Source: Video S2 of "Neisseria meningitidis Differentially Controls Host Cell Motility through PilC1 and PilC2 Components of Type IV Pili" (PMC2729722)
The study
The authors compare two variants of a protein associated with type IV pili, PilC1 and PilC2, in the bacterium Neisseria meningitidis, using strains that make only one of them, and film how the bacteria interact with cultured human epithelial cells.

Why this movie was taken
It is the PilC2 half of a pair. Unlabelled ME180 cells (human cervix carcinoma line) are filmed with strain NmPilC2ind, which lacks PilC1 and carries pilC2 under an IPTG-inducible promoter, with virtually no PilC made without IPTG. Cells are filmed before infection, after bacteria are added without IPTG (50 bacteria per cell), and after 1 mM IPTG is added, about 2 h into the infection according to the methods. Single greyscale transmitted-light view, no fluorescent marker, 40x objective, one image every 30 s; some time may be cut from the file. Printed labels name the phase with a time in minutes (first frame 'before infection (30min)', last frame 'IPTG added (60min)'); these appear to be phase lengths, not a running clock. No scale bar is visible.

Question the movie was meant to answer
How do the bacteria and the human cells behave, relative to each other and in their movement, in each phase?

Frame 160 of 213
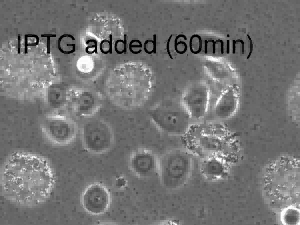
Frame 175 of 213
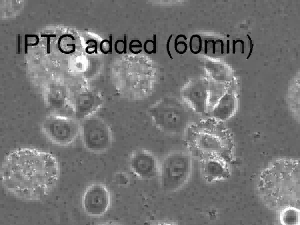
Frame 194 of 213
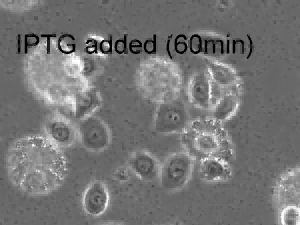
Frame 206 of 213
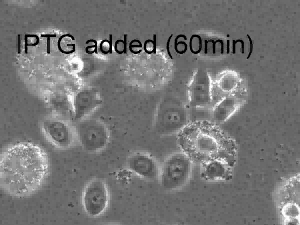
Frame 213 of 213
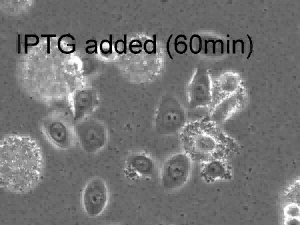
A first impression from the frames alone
The advancing aggregate appears to drag a loosely attached rounded cell off the cell beneath it, and the refractile pair comes apart. Seen: the lower refractile body stays in place to about 164, then shifts toward the upper-left aggregate by roughly half its own diameter as the mass reaches it (170-188), loses its uniform glare and becomes granular. A dark, nucleus-like body with a lamella becomes visible on the side it left. The other refractile body, partly hidden by the printed label, seems to move the opposite way. Flat neighbours shift little. Inference: pilus contacts may transmit aggregate contraction to a poorly anchored host cell. Host remodelling, pushing by the mass or spontaneous detachment remain possible. This refines the earlier note that host cells hardly shift.

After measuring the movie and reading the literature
A loose human cell shifts as clumps merge
In one event in this movie, as two clumps of meningococci merged against a bright, round human cell that was already rounded before infection, the cell moved about a third of its width into the clump within two and a half minutes while nearby flat cells stayed put; a second round cell touching a clump showed no such jump.

This rests on one event in one body, and the tests that would show cause (a pilT or no-aggregate control, repeats, a force readout) cannot be run on these files. A second rounded cell, at the corner and cut by the frame edge, touches an aggregate without jumping: 1 of 2.

Near the upper left two refractile bodies sit together, the lower one over a flat cell. They were rounded before any bacteria were added. After IPTG the bacteria gather into large aggregates. One lies to the left; a smaller one touches the upper body, as the paper's unlabelled Figure 3 frame shows.

What is seen: from about frame 157 the small aggregate slides left over the pair, and at about 172-177 it fuses with the left one, whose front reaches the lower body at the same moment. Within one or two frames the body, creeping left at about 0.2 px per frame, moves at about 1 px per frame, covers 5 px in 2.5 min, about a third of its width, then slows. Its dark centre and edge move together, its glare becomes patchy, and the nucleus-like patch beneath becomes clearer. Six other cell patches move less than half a pixel and the lamella beneath does not move in the burst. So it is a real relative displacement, not drift, codec error or covering alone.

What speaks against the reading: the body was not still until 164, having crept about 9 px first, which partly meets the first reader's own refuting condition. Before infection the same edge made 5-frame steps up to 3.6 px, so the 5.1 px burst is the largest but not far beyond its spontaneous range. It is not pulled off the cell beneath; it still touches that nucleus at the end. The upper body goes the other way, but mostly after frame 193, before the right-hand aggregate arrives, so a second pull is not needed.

What is inferred: bacteria bound to a weakly held cell carried it as two aggregates fused. The left mass did not push it, as the body moved into that mass. A shove by the upper aggregate, or a release that happened to speed up, remain possible.

The paper says attachment is unaltered with PilC2. This does not overturn that, as the cell was rounded beforehand. In the PilC1 movie a cell lets go and joins a cluster by its own release, so there is no repeat. Fusing microcolonies and pilus forces on host cells are established. I found no print account of a whole host cell moved this way. Modest interest.

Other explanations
1. Spontaneous creep or release of a dying or rounded cell that happened to speed up at contact (about 23%). For: leftward creep of about 0.17 px/frame from about frame 120, steps up to 3.6 px before infection, refractile beforehand. Against: the burst is the largest step measured in the usable phases, and coincides with contact.
2. Push by the upper aggregate sliding left across the body, or passive rounding of the fused mass, with no pilus pull on the host cell (about 14%). For: path and timing match. Against: not separable here; the body sits at the edge of the mass.
3. Contraction of the underlying cell carrying the body (about 5%). For: its lamella edge moves about 3 px left from 176 to 188. Against: it does not move during 172-176.
4. Optical covering or halo loss only (about 3%). Against: dark centre and edge move together and stay displaced.
The upper body's opposite move is mostly late (193-213), after the left-going aggregate has left it and before the right aggregate reaches it (about 208-210), so recoil or its own rounding is likelier than a second pull.

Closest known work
Nearest opened: PMC5142622 (passages read): says gonococcal microcolonies move, crawl together and fuse on epithelial cells, and that pilus retraction exerts substantial force and reorganises the host cortex; it uses ME180 cells. Same: motile, fusing microcolonies and force on host cells. Left as new: one whole rounded host cell displaced at the time of fusion.
PMC2729722 (opened, source): loosening and infected-cell aggregates with PilC1; no alteration claimed with PilC2; no link to aggregate fusion.
PMC3038865 (passages read): 30-100 pN forces on pilus-coated beads; cortical response, and in rare cases the epithelial cell pulls the bead. No host cell moved.
PMC2292754 and PMC2889423: tried, not in the open collection; known only as citations.
PMC4565587, PMC8132470, PMC6224386: only openings seen in searches; pilus-driven microcolony formation and intercellular forces.
No paper found in ten searches describes an aggregate moving a whole host cell; the searches match titles and abstracts only.

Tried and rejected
A threshold centroid failed after 173 because of bright bacteria and a box cut at y=66; replaced by right edge and dark centre. A brightness-based front found the body's own halo; replaced by frame-to-frame activity. First dark-centre search locked on the rim; repeated with tighter rows. Template tracking of 14 other cells to test contact against jumps was only partly usable: some tracks jump 6-7 px at frames 134, 146 and 170 (one at a codec spike) and were not checked by eye, so they are not counted for or against. In it the flat cell at (58,97), in lasting contact with the left aggregate, had its largest 5-frame shift (3.8 px) from frame 149, not at 172. The upper-right cell that rounds at 194-206 was not a contact-timed displacement. No micrometre scale, so distances stay in pixels.

